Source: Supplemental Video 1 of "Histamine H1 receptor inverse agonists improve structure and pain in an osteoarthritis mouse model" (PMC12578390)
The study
The authors test the antihistamine cyproheptadine, a ligand of the histamine H1 receptor (HRH1), in human joint cells and in a mouse model of osteoarthritis, and ask which signalling routes it acts through, including calcium signalling.

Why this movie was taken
It belongs to a set of live calcium recordings in the chondrocyte line TC28. Here the cells were pretreated for 1 hour with DMSO (the solvent control) and then given histamine (10 µM). A companion movie shows cells pretreated with cyproheptadine (30 µM) instead. Green fluorescence reports intracellular calcium (brighter when calcium is higher); the calcium indicator is not named in the text available. Single panel, one field of many cells, green channel only. Playback is 50x real speed; the frame interval, the exact moment of histamine addition and the scale are not given, and no clock or scale bar is visible in the first and last frames.

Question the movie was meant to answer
Does intracellular calcium change in TC28 cells given histamine after solvent pretreatment, and if so, when, in which cells and for how long?

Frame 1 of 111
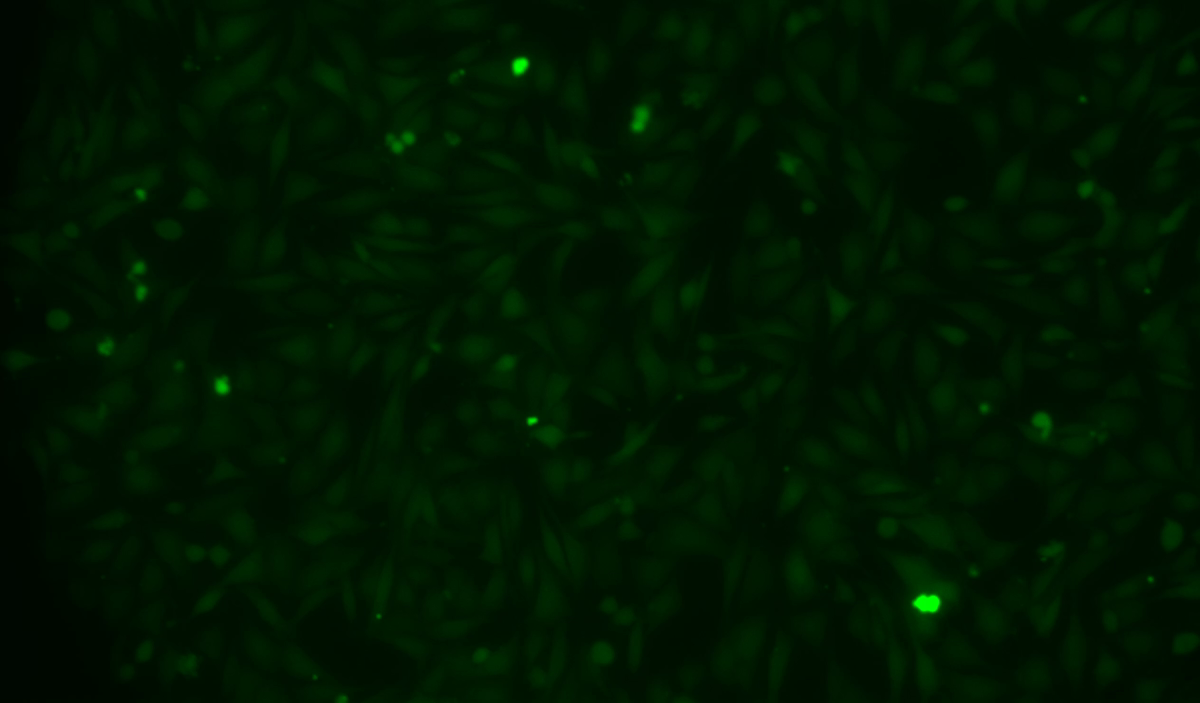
The TC28 chondrocytes sit at rest here, holding cytosolic calcium low: across the near-confluent layer of spindle-shaped and polygonal cells, almost every cell gives only a faint, even calcium signal. In cells generally, pumps keep cytosolic calcium near 100 nM by moving it out of the cell or into the endoplasmic reticulum, so a small release stands out sharply.

Histamine tests that store. In other cells, HRH1 couples through Gq to phospholipase C, which makes IP3; IP3 opens receptor channels on the endoplasmic reticulum, and store depletion can then draw in calcium from outside. If TC28 cells carry working HRH1, histamine should produce a fast rise, then a decline as pumps and receptor desensitisation take over. DMSO pretreatment leaves the receptor free of cyproheptadine, so this is the reference response.

A few small, rounded cells or clusters are already intensely bright. They are probably dying or loosely attached cells with failed calcium control or concentrated indicator, and so poor guides to signalling. The spread cells differ modestly in brightness, which may reflect thickness or indicator loading as much as calcium. Nothing here suggests that histamine has acted yet, though one frame cannot establish when it was added.

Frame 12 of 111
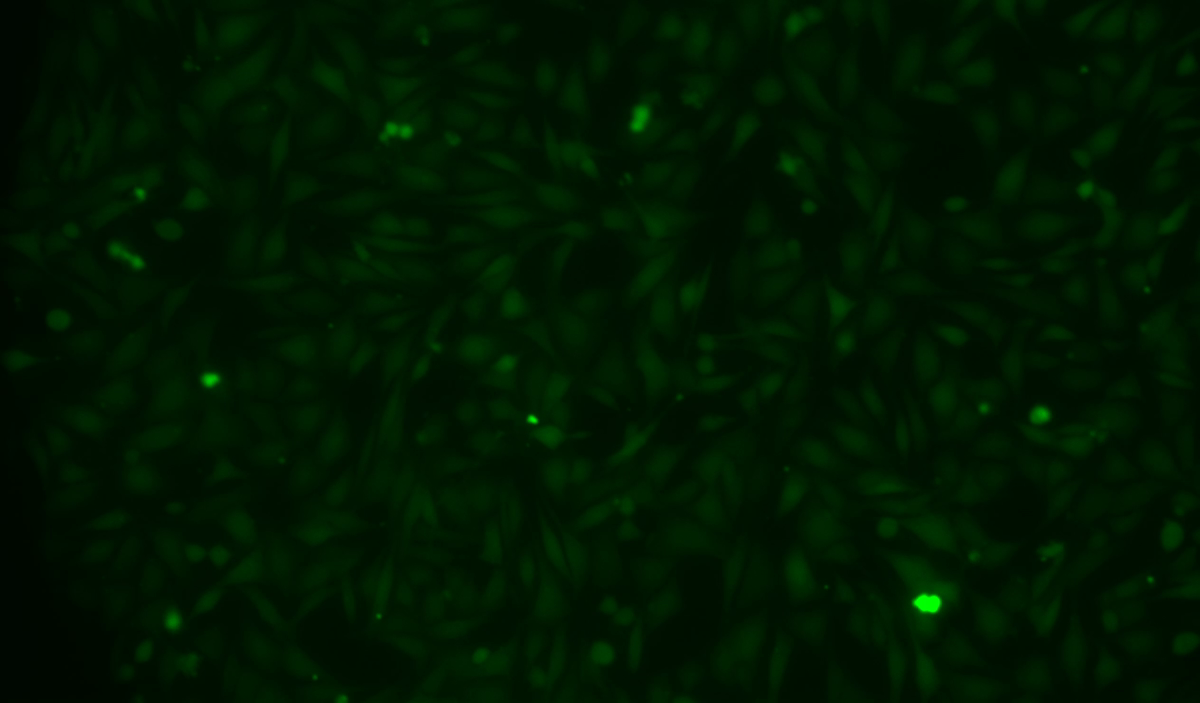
The attached chondrocytes still hold calcium near its resting level, but the fluid above them has probably just been disturbed, most likely by histamine being added. The spread cells keep their positions and stay dim through frame 10, giving a stable baseline with no obvious spontaneous calcium spikes. By frame 12 several bright rounded cells have abruptly shifted or turned, one has left its place near the upper edge, and another has appeared near the lower left, while their spread neighbours have not moved. Cells crawling or dying would not all jump together, so flow is the better explanation, and it supports the earlier reading that these are loosely attached.

The spread cells show at most a slight lift in calcium signal, too small to call a response. If histamine did arrive here, it still has to mix and reach the receptors, and Gq and phospholipase C must then build up enough IP3 to open the stores. A mechanical response to flow is also possible, so the timing of any coming rise will matter.

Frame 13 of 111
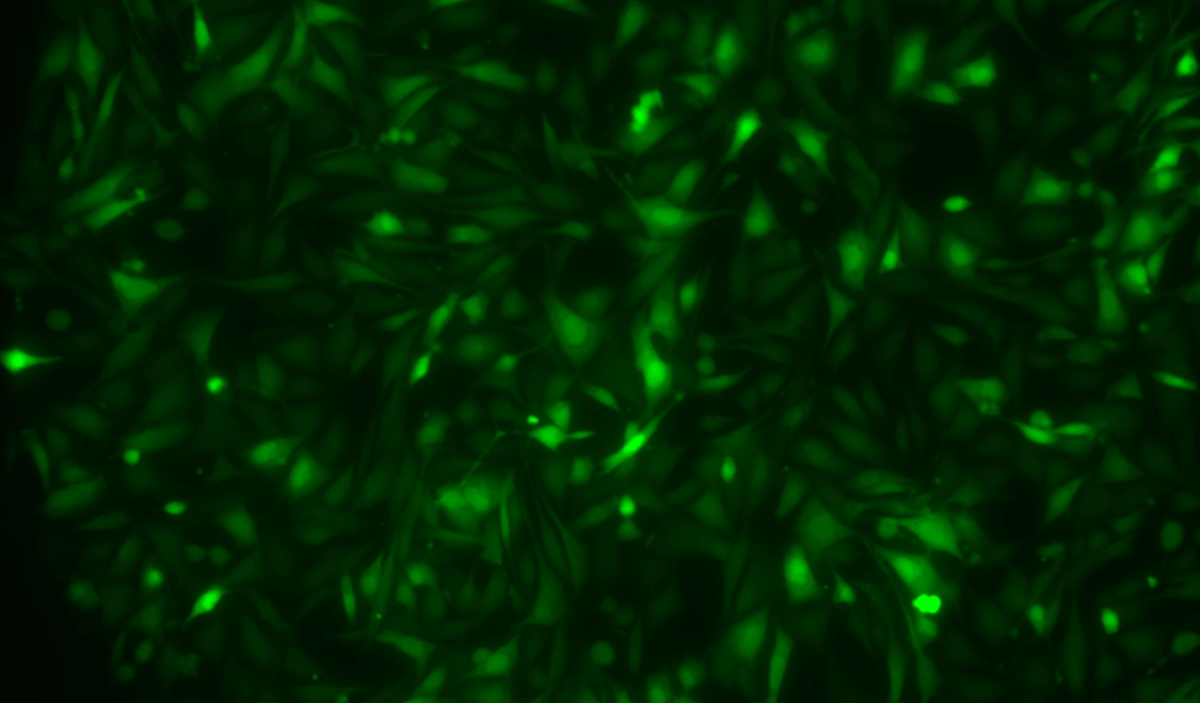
Calcium is now surging in many attached chondrocytes across the layer within a single frame interval, the first clear response in the movie. The strongest responders are scattered, and cells that were barely visible at frame 12 now shine beside neighbours that remain dim or have risen only modestly; roughly one cell in five has already passed half of its later peak rise or is about to. With no wavefront spreading from one cell, a stimulus reaching the whole layer fits better than cell-to-cell relay, though one interval could hide a fast wave.

The likeliest cause is histamine driving HRH1, Gq and IP3-triggered store release. The uneven response probably reflects differences in receptor number, IP3 sensitivity or the time each cell takes to reach threshold, so dim cells may simply be late. In several responders the signal fills the cell body and is strongest centrally, where the cell is thickest and calcium can enter the nucleus through its pores.

Loose rounded cells have shifted again, so fluid is still moving. In the companion solvent-only recording loose cells are also displaced at about this point, yet no shared rise follows, so flow alone is an unlikely cause.

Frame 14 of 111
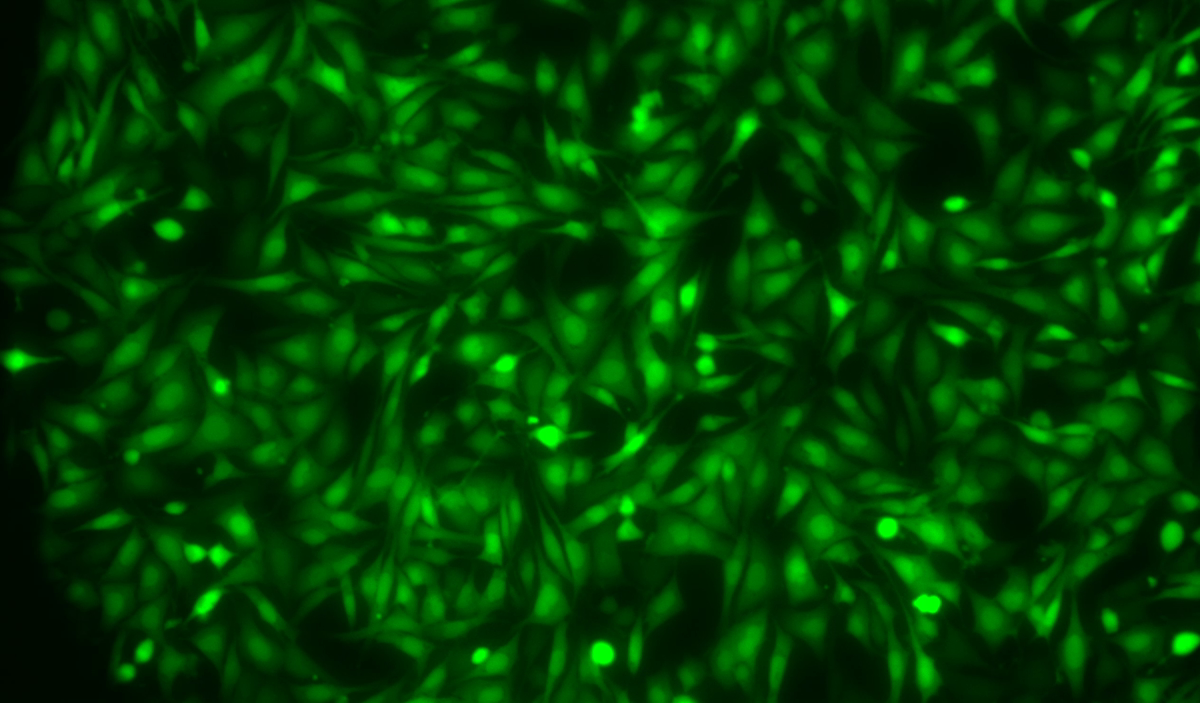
Calcium release has now spread from a scattered subset to nearly the whole layer: most chondrocytes that were dim one frame ago have risen sharply, filling in the gaps between the first responders, and more than four in five have passed half of their own peak rise. This supports the idea that they were late rather than unresponsive. Several early responders have levelled off or dimmed slightly, so cells probably cross the IP3 threshold at different moments, with pumps already opposing release in the earliest. The near-universal response suggests that most of these cells carry a working receptor and filled stores, if histamine is the trigger. That reading is supported by the companion recordings, where neither solvent alone nor histamine after cyproheptadine produces a shared rise.

Many spread cells show a bright central oval, consistent with calcium reaching the nucleus, although thickness and indicator behaviour there can exaggerate it.

Several rounded cells that were dim, including a close pair near the centre, have flared strongly, so rounding alone does not mark failed calcium control. A few others stay dim and may lack receptor, stores or indicator.

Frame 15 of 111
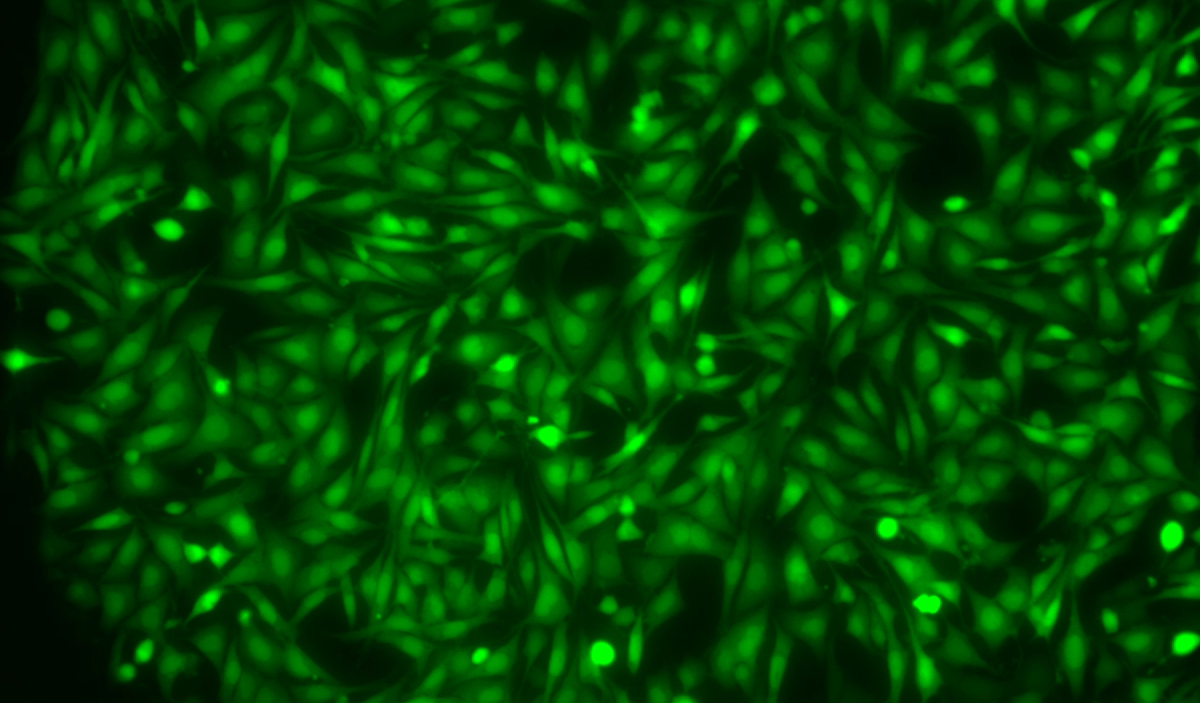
Late chondrocytes are now releasing calcium, so recruitment of the layer is nearly complete and the response is at its collective peak, with the typical cell about 3.6 times brighter than at rest, although the signal is not calibrated to calcium. Roughly two cells in five are still climbing in this interval, among them several spread and spindle-shaped cells toward the left side that were almost invisible beside bright neighbours. Late cells are about as common on the right side as on the left and sit beside early ones. Slow arrival of histamine from one side is therefore a poor explanation, and differences in receptor number or IP3 sensitivity probably account for much of the delay. In HeLa cells, for comparison, cell-specific phospholipase C activity makes histamine responses differ between neighbours (PMC3903530).

Several rounded cells that I suggested might lack receptor, stores or indicator have also brightened, including an isolated one near the left edge that roughly doubles, so these were simply slow.

Many earlier responders hold steady or dim slightly. Pumps and extrusion are probably balancing, or starting to outpace, release, but the fall is too small to call recovery.

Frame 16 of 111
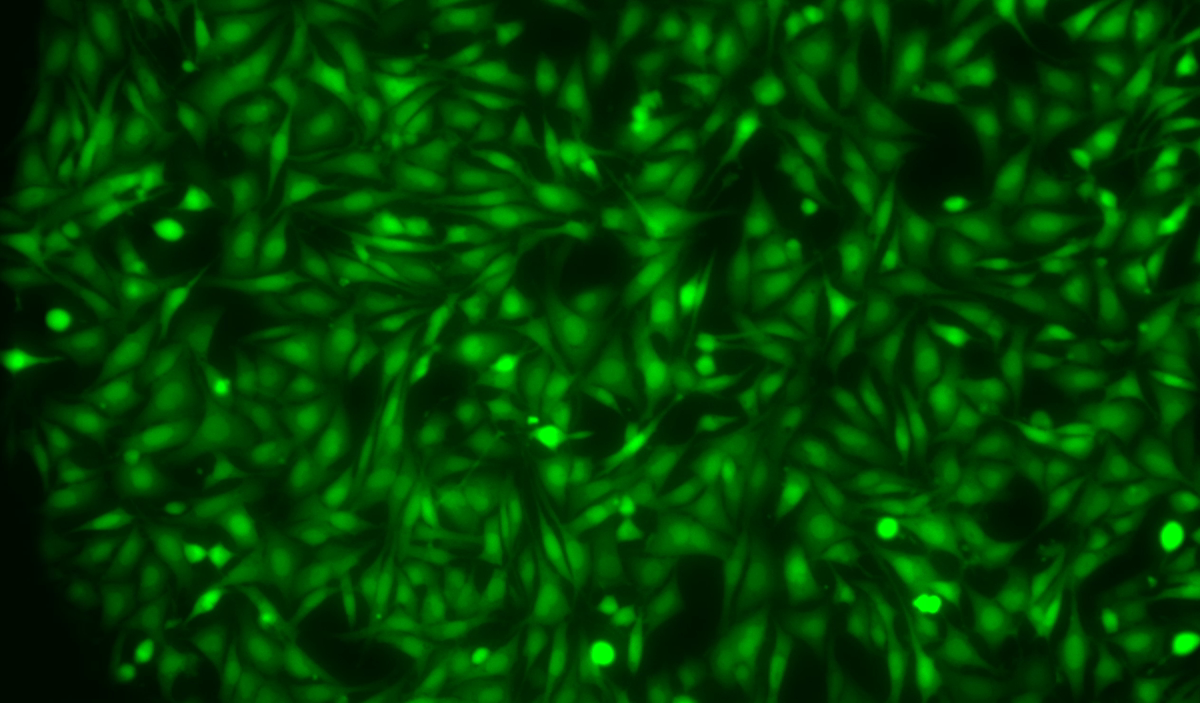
The layer has passed from recruitment into a balance between calcium release and removal, with about one cell in ten still climbing. Most other chondrocytes hold steady or dim by a few per cent, so pumps are probably just matching or beginning to outpace release and any entry from outside.

Near the left edge, the isolated rounded cell climbs well above its previous level, a thin spindle cell beside a gap lights along its length, and a small rounded neighbour also rises. The isolated cell's rise spans at least two intervals, so its release or entry is still outpacing removal.

Other late cells brighten near the lower centre and along the right side, so late histamine arrival in one region cannot explain the delays. Their neighbours are already at plateau, which favours cell-to-cell differences, probably in receptor number or the time needed to build up IP3. Rounded cells may also have less surface exposed to pumps and receptors relative to volume, but that is a guess.

One apparent riser near the lower left is different: a loose rounded cell seen on its own in the last frame has slid onto a spindle cell, and the extra brightness there is its own.

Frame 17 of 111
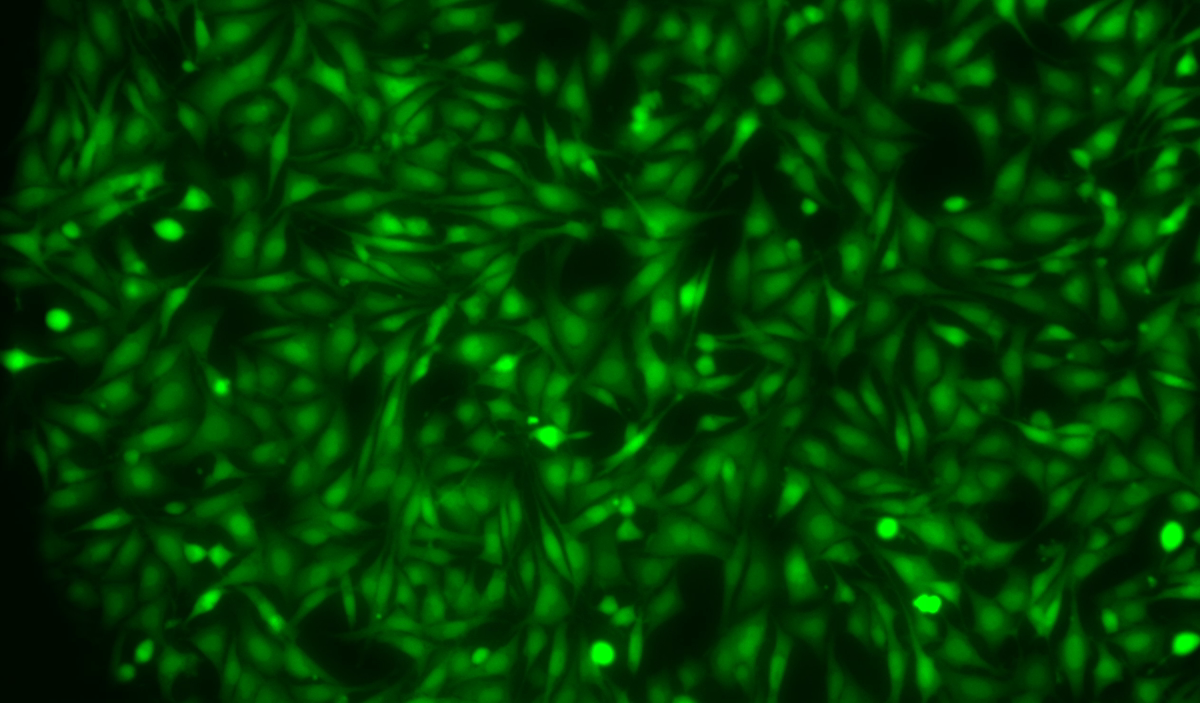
The chondrocytes are now tipping into recovery: nine in ten dim together, by about 6% in this one interval, while keeping far more calcium than at rest. Removal has therefore begun to outpace release. The rise took most cells only one or two intervals, whereas this fall is slower. That asymmetry fits stores emptying abruptly, with IP3 still present or calcium entering from outside while pumps work against it. Bleaching is not a likely cause, because the signal did not fall at all over the eleven frames before the response.

A few stragglers still climb, so recruitment has a thin tail. A small rounded cell near the left edge, a few cells along the lower right and a small star-shaped cell right of the upper centre brighten among cells already past their peak, which again favours each cell's own threshold over late histamine arrival. The bright streak on an elongated cell near the lower left is still the loose rounded cell passing over it.

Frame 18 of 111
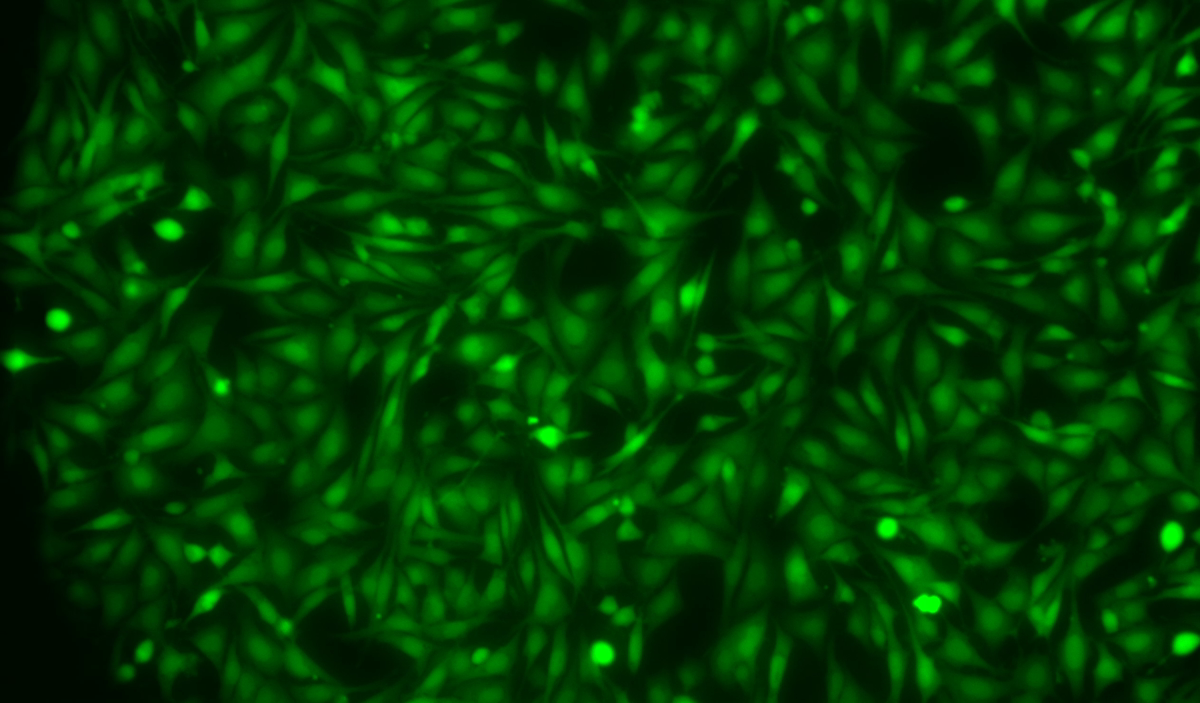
The chondrocytes continue their shared recovery: nearly every cell dims again, by about 7% in one interval, yet about three quarters of the peak rise remains. The repeated direction in almost all cells makes net removal far more likely than flicker. Cells probably still make some IP3 or admit calcium from outside, so pumps regain ground gradually, and neighbours fall together without obvious oscillations.

Recruitment has dwindled to a handful of cells. The small star-shaped cell right of the upper centre keeps brightening without moving while everything around it fades, so it is a slow responder whose release or entry still exceeds removal. Near the lower left, the loose rounded cell has slid off the end of the spindle cell and sits farther along the same line, leaving the spindle cell dimming like its neighbours.

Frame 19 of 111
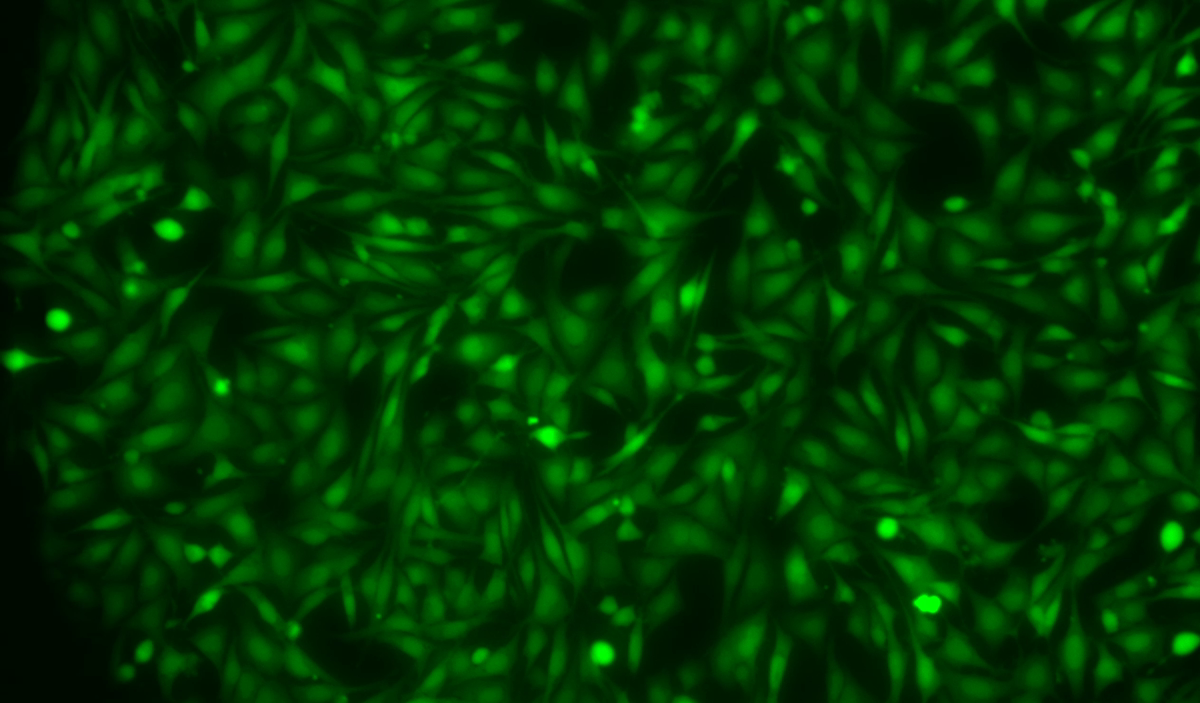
The chondrocytes are still clearing calcium. Almost every cell dims by about another 8%, and bright and moderate responders fall together, with roughly 70% of the layer's peak rise remaining. The amount lost per frame is nearly the same as in the previous intervals, so pumps are probably still working against residual IP3-driven release or entry from outside.

The star-shaped cell right of the upper centre is the exception: it stays in place and climbs again, now clearly brighter than the cells touching it. A single slow rise in one cell is late recruitment, or perhaps a second release on top of a small first one, and it is not an oscillation. Elsewhere no cell drops back to baseline ahead of its neighbours, so there is no sign yet of the repetitive calcium oscillations that Gq-coupled receptors can produce in other cells.

Near the lower left, the loose rounded cell has moved a little farther along the same line while the attached cells around it stay put.

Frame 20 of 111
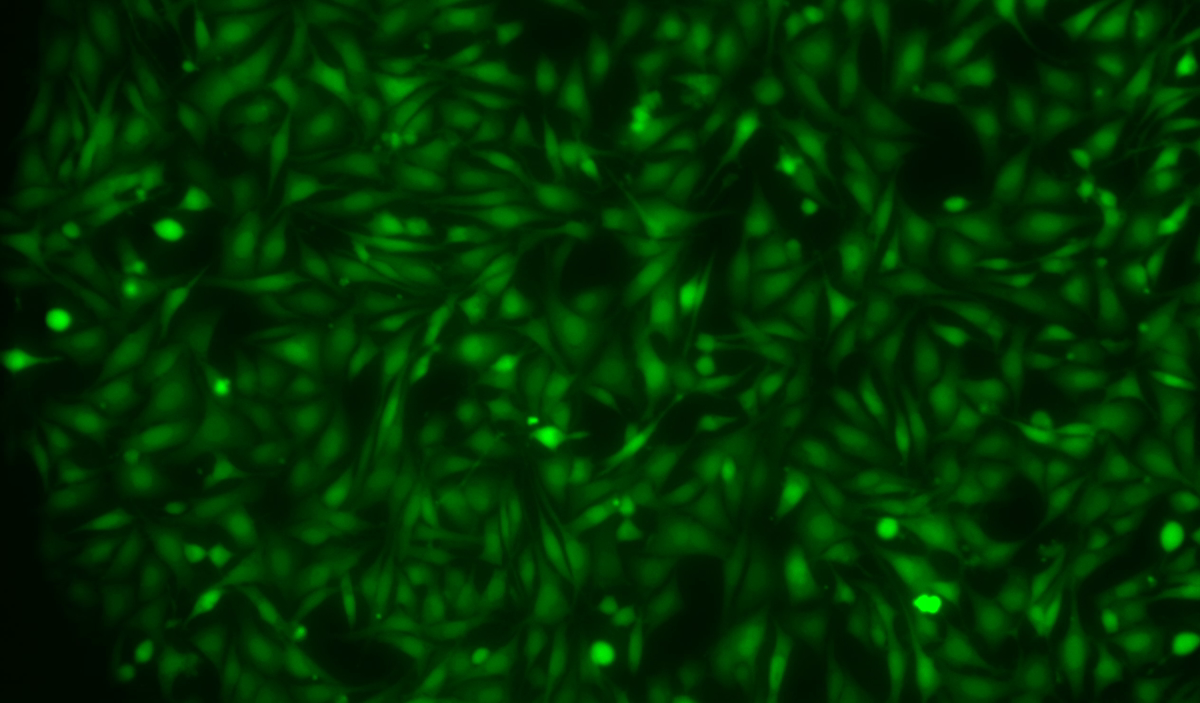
The chondrocytes are still losing calcium at a steady rate, with another shared dimming of about 9% that leaves almost every cell body well above rest; the typical cell now keeps just under 60% of its peak rise. Strong and moderate responders keep their rank. The decline therefore looks like a shift in balance across the population, with pumps ahead of whatever release or entry persists, rather than individual cells switching off.

The star-shaped cell in a cluster right of the upper centre brightens further, for at least the sixth frame running, and is now nearly three times its starting level. It keeps its place and outline while adjoining cells fade, so this is a late calcium rise in that cell and not a loose body drifting over it. Slow build-up of IP3 could explain it, as could calcium entry once its stores had emptied. Near the lower left, the loose rounded cell drifts on again past stationary neighbours.

